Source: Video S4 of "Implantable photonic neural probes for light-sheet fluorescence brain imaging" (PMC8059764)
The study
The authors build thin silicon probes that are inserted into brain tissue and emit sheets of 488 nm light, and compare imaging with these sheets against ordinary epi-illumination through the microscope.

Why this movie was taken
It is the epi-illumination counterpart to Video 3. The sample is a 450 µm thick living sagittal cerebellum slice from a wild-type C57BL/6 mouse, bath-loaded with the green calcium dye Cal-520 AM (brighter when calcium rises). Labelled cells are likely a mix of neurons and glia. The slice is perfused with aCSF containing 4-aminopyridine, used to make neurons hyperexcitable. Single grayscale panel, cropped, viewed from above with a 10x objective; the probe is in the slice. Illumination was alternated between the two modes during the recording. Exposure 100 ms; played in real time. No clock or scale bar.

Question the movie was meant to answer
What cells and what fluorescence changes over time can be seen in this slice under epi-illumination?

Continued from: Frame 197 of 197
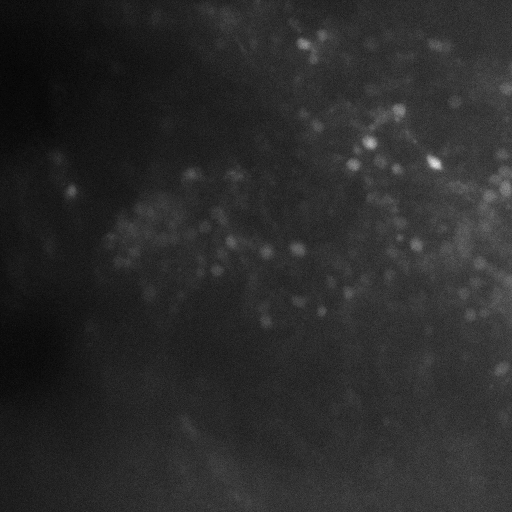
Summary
Cells in this living cerebellar slice keep resting calcium low, and Cal-520 brightens when calcium enters or leaves stores. By blocking potassium channels, 4-aminopyridine prolongs spikes and promotes firing. The near-uniform twofold brightening at frame 2 was probably excitation coming up. After that, roughly sixty small sites, mostly dim somata, took up calcium over about 20 s (assuming 100 ms per frame). One rose abruptly near 2.3 s (frame 23), was half cleared by 3.8 s, and fired again at 6.9 and 14.6 s. An elongated structure, already clearing at the start, loaded again near 9 s, and a lower-edge soma fired for a fourth time at 19.5 s. Fast rises with half-falls of roughly one to two seconds fit spike-driven entry followed by pumping, exchange and store uptake, with dye buffering slowing the fall; a few cells held plateaus for several seconds. The spindle-shaped cell and most well-loaded somata showed no clear transient. Individual members of the packed cluster did respond. No network-wide burst appeared, but small groups started together, some repeatedly.

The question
The movie answers this partly. Rounded somata, a spindle-shaped cell with a thin process, hazy neuropil and a packed cluster of small somata are visible throughout. Local calcium changes are clear: frame 40 shows a compact soma absent at frame 1 and largely gone by 93; frame 93 shows the elongated structure and a small soma below the cluster; frame 150 shows a soma between two loaded cells; frame 197 shows a lower-edge soma. Cell types remain unresolved without markers, and spiking is inferred. Out-of-focus light hides weak responses, and depth is uncertain. A companion recording shows the same cells lit from the probe itself, which supports reading this one as epi-illumination, but these frames alone offer no direct light-sheet comparison.

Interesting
1. The clearest responders were dim at rest, while bright cells stayed steady apart from a slow loss of a few percent, probably bleaching (frames 40, 150, 197). Bright cells could be glia, quiet neurons or damaged cells with high calcium; high baseline also hides small rises. The pattern is fairly certain, its cause is not. Measuring ΔF/F, adding glial markers and patching both groups would test this.

2. Firing was sparse but partly coordinated. Three somata rose together at frames 23 and 146, and sites more than ten soma diameters apart rose together at frames 4, 18, 59 and 166; most of the latter's onsets also coincide in the companion recording. This is much more than chance timing gives. Shared mossy-fibre input is likely, since one fibre forms many rosettes, each contacting many granule cells (PMC5390267), but parts of a single cell could explain some pairs. The co-activation is fairly certain, its source is not. Glutamate and GABA-A receptor blockers, and filling single fibres or cells, would separate these.

3. The elongated structure brightened from frame 90, was at half by 111 and loaded again near 126, while the rounded soma at its end stayed bright. It could be a dendrite with separate calcium handling, a glial process or an overlapping cell. The unequal fall is fairly certain, continuity is not. Two-photon stacks with single-cell dye filling would show whether they connect.

